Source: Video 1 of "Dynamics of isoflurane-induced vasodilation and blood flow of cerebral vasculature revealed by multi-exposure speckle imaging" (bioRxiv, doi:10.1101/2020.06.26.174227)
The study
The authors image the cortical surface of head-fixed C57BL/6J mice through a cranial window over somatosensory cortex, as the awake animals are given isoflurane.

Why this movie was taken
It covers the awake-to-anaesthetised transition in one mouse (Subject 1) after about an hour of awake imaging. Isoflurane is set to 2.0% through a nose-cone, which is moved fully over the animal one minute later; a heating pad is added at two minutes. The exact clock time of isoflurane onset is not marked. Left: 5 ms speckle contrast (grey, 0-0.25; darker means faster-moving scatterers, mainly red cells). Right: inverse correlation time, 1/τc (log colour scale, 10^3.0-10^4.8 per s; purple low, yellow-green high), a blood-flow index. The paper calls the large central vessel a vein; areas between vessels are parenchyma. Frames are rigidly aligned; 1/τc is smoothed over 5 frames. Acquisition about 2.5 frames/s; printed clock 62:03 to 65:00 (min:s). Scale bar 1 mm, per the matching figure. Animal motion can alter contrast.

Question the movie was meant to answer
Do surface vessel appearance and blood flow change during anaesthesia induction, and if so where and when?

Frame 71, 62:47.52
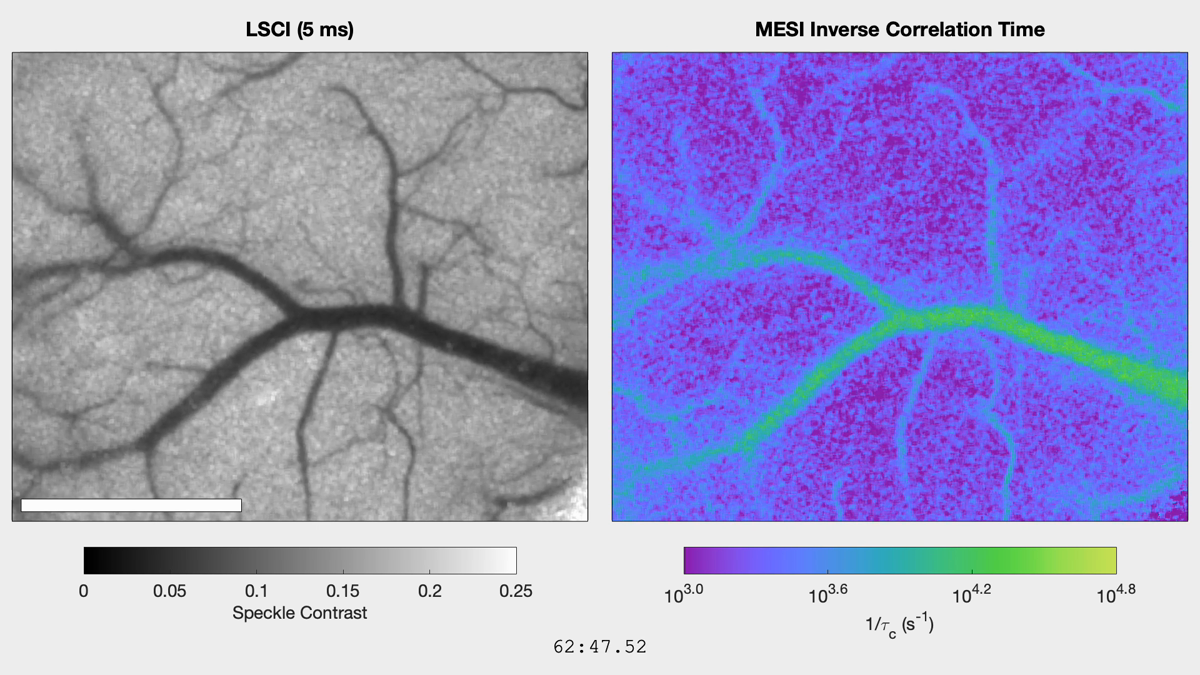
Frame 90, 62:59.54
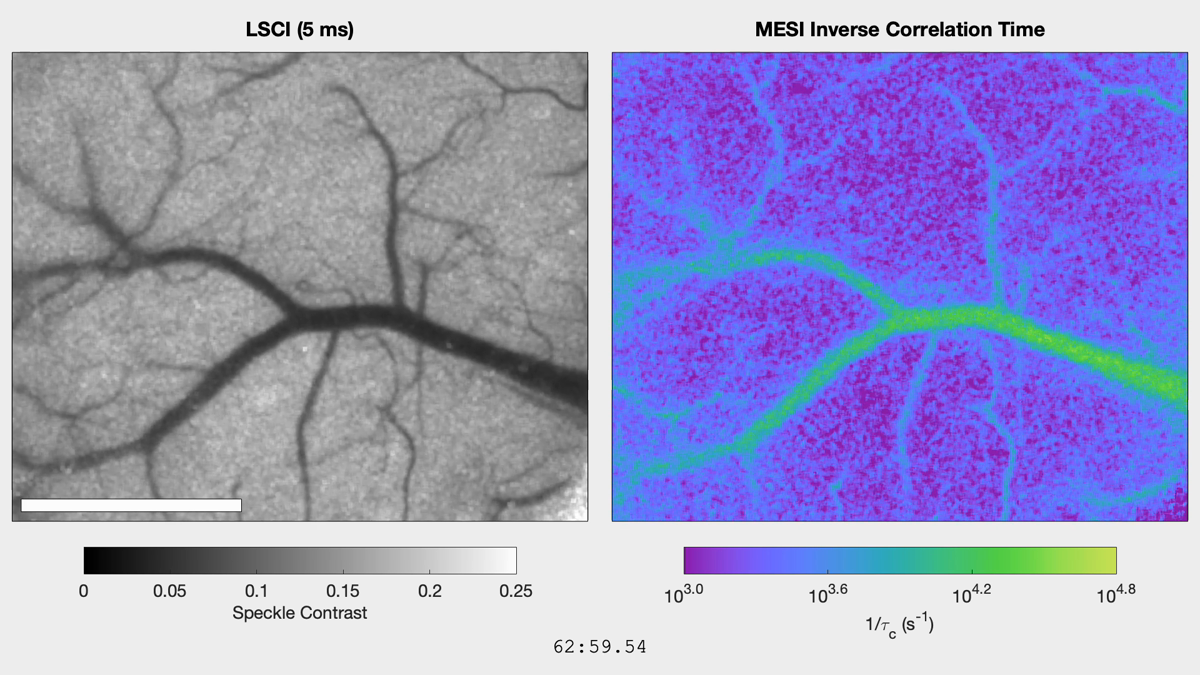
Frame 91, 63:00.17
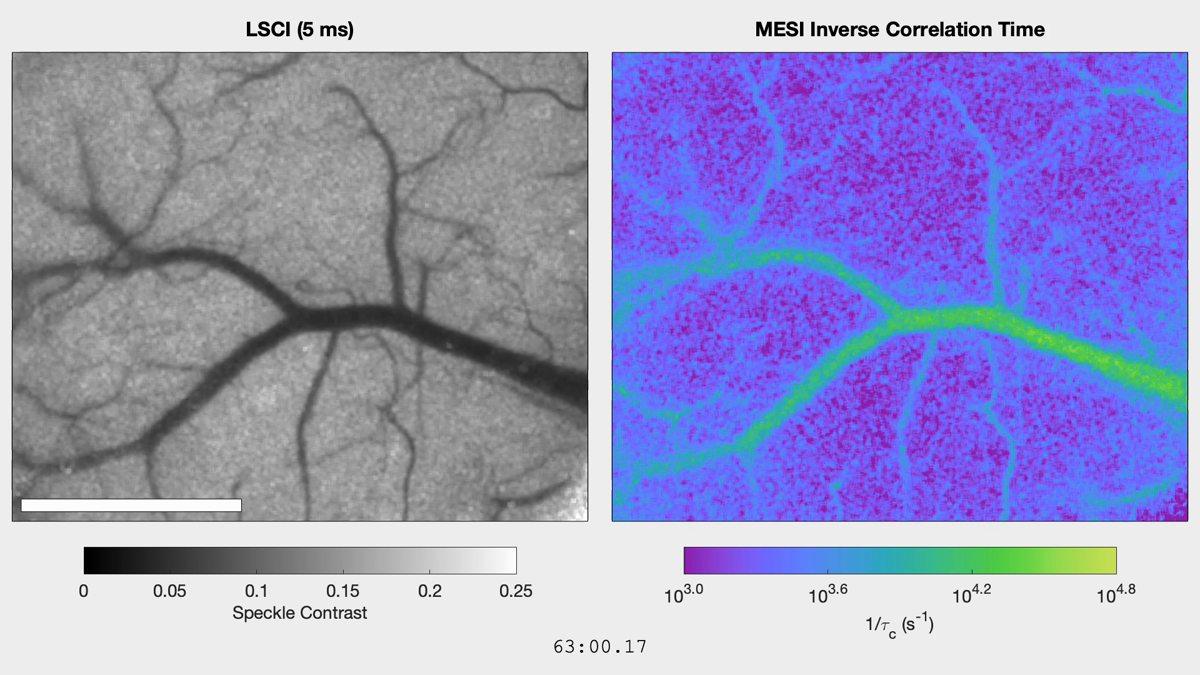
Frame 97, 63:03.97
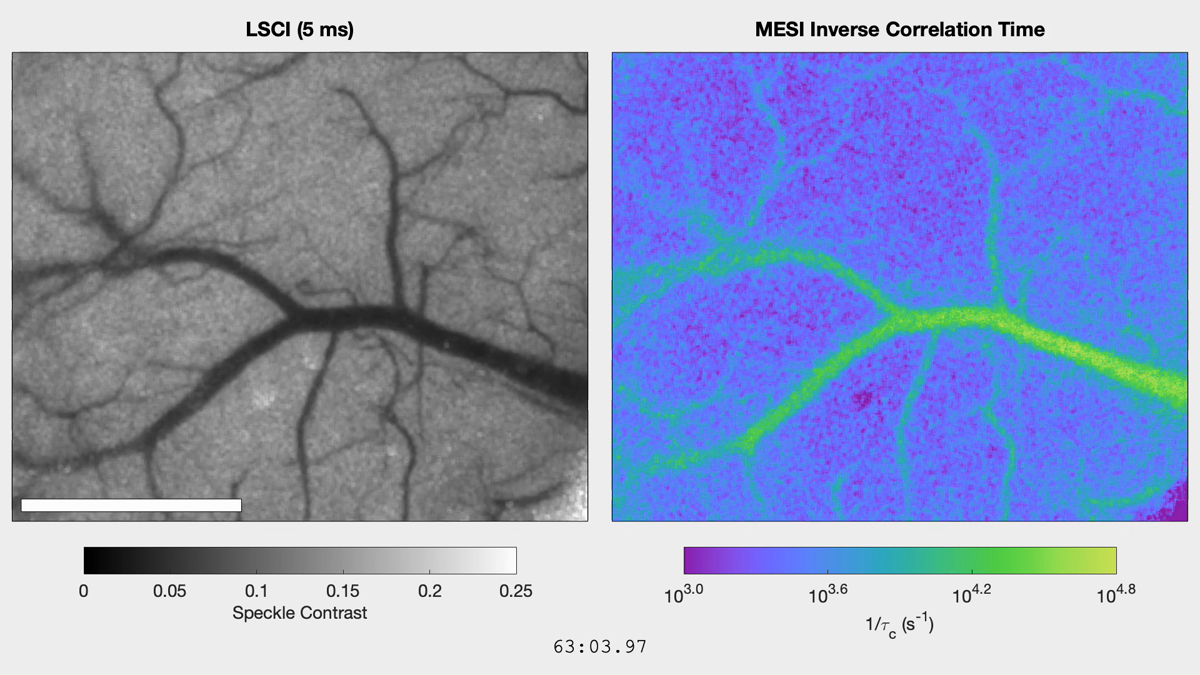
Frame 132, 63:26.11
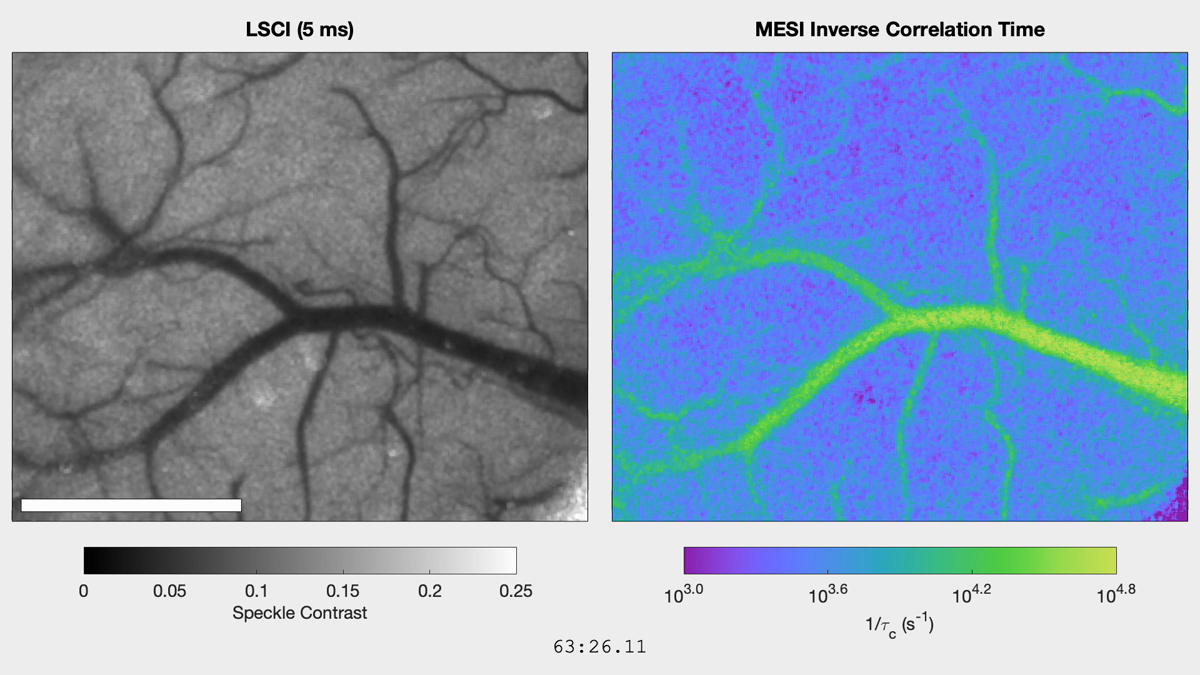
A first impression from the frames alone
Flow rises in two phases: a rise within seconds at about 63:00, a slight setback, then a slower climb to about 63:35. Seen: parenchymal contrast falls and 1/tau_c rises across the field between frames 91 and 97. There is a small rebound around 63:06-63:09, then a second climb from about 63:12 to a plateau. Widening appears only in the second phase. Known: neural or arousal-driven dilation and blood-pressure surges act in seconds, while an inhaled agent needs uptake and slower vessel-wall relaxation. Inference: the transition may contain two mechanisms, a fast one (arousal, pressure, breathing or nose-cone placement) and a slow one (isoflurane relaxation). A single ramp of anaesthetic would not obviously give this step and shoulder. Nose-cone timing is unmarked, so assigning the step to it is a guess.

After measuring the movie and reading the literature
Brain flow jumps, pauses, then climbs under isoflurane
In one filmed mouse going under isoflurane, the cortical blood-flow signal jumps within about three seconds as the brain shifts slightly in its window, pauses for roughly ten seconds, and then climbs more slowly while the large veins begin to widen.

This is one induction in one mouse, with no sham cone, pressure or motion record. What is seen can be stated firmly; why it happens cannot.

After a flat minute, the flow index steps up at about 63:00 and climbs again from about 63:12. Both rises exceed four baseline sd in 87 of 87 field tiles, and in 86 of 87 the intervening slope is lower than both neighbours. Vein 1/tau_c goes to about 1.75 times baseline, holds, then reaches 2.5 times by about 63:35. A two-component fit is favoured in vein, moderately in parenchyma, barely in small vessels.

Two limits apply. Both panels are 5-frame running means; the contrast step really takes about 2-3 s. And part of the contrast setback is one or two motion-like frames inside that average. With all motion-marked frames dropped, the step level and later climb survive, but the pause cannot be resolved.

The tissue also shifts abruptly and non-rigidly with the step, by up to about 10 um. I tested whether that makes the step. Step size is unrelated to local displacement (r = -0.08), and warping the tissue back changes the vein from 1.77 to 1.80 times baseline and parenchyma not at all. Misalignment is therefore an unlikely cause, though tremor or breathing that decorrelates speckle remains untested. A small awake shift brought no flow rise.

Large veins are not wider in the fast phase (0 of 6 segments) but all are by the end. Thin vessels may widen early, within noise. An arterial lead is not clear: the upper-right artery rises less than the vein at first.

The favoured reading is a fast movement, arousal or pressure component followed by slower isoflurane relaxation. A two-stage isoflurane effect remains possible. Assigning the step to the cone is unresolved, because Fig. 2 puts the cone on the step and Fig. 4a, if the same session, about 20 s later.

All four source figures were opened. The paper plots the transition and rise times and warns of posture shifts, but does not describe the step and shoulder. Its rise-time analysis is the nearest known result; other papers read cover slow anaesthetic dilation or fast and two-stage responses to behaviour or stimulation. What is left as new is the shape, its coincidence with displacement, and flow rising before venous widening, in a single case.

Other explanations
1. Isoflurane alone in two vascular stages, arteries first and veins later (about 30%). For: veins do not widen in the fast phase; many of the paper's group artery rise times lie near 35-40 s. Against: a 2-3 s step is fast for inhaled uptake; it coincides with displacement; the upper-right artery rises less (x1.28 after warping) than the vein (x1.80) in the fast phase, and the upper-left x1.43, which does not fit a clear arterial lead; thin-vessel widening is within noise.
2. Step mainly from motion or misregistration (about 8%, lowered). For: displacement, K spikes, the authors' own warning. Against: the warp, displacement and frame-removal tests. It does explain part of the K overshoot and the vein-edge bands. Tremor or heavier breathing that decorrelates speckle without displacement was not testable.
3. Display, saturation or splice (<2%): low-end clipping 0.4% of parenchyma pixels before, high-end 0.5% of vein pixels after.

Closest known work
Nearest: the source preprint 10.1101/2020.06.26.174227 (opened): same transition, with rise times. Left as new: the step-pause-climb shape, its coincidence with tissue displacement, and flow rising before the large veins widen, in one induction.
PMC11568297 (passages read): two-photon diameters through awake-to-anaesthetic; sevoflurane arterioles dilate within 3 min, peak near 15 min, no significant venule change. Same slow arm; does not address seconds.
PMC9780254 (passages read): early and late arteriole dilation to whisker stimulation, awake mice. Same shape, different trigger.
PMC11931294 (passages read): locomotion evokes fast haemodynamic change and an early draining-vein HbT fall. Fits a movement-linked fast component; no anaesthetic.
PMC12822393 (passages read): LSCI awake versus isoflurane, recorded at least 20 min after induction.
PMC5217600 (passages read): isoflurane and speckle imaging in stroke; no induction transition.
Search abstracts only: PMC7556878, PMC7758068, PMC6893036 (behaviour, sleep and flow); PMC3377629, PMC6956953 (low-dose volatile excitation, no flow).

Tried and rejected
Step made by smoothing or display: rejected.
Step made by misalignment: tested by warping, by displacement correlation and by dropping motion frames; not supported.
K setback wholly biological: rejected.
Pause independent of motion-marked frames: tested, not shown.
Uniform decorrelation: not favoured; the lower-right corner's 1/tau_c falls as the field rises, though its K also falls, so it is not a clean static control.
Later cone or heating-pad marks: no clear event.
Exact onset time: unresolved; Figs 2 and 4a differ by about 20 s, and the printed clock advances 0.633 s per frame against about 0.4 s implied by 2.5 frames/s.
Undoing the running mean builds up period-5 noise, so only step duration and outlier frames were used. A check returned nothing; replaced by a check.

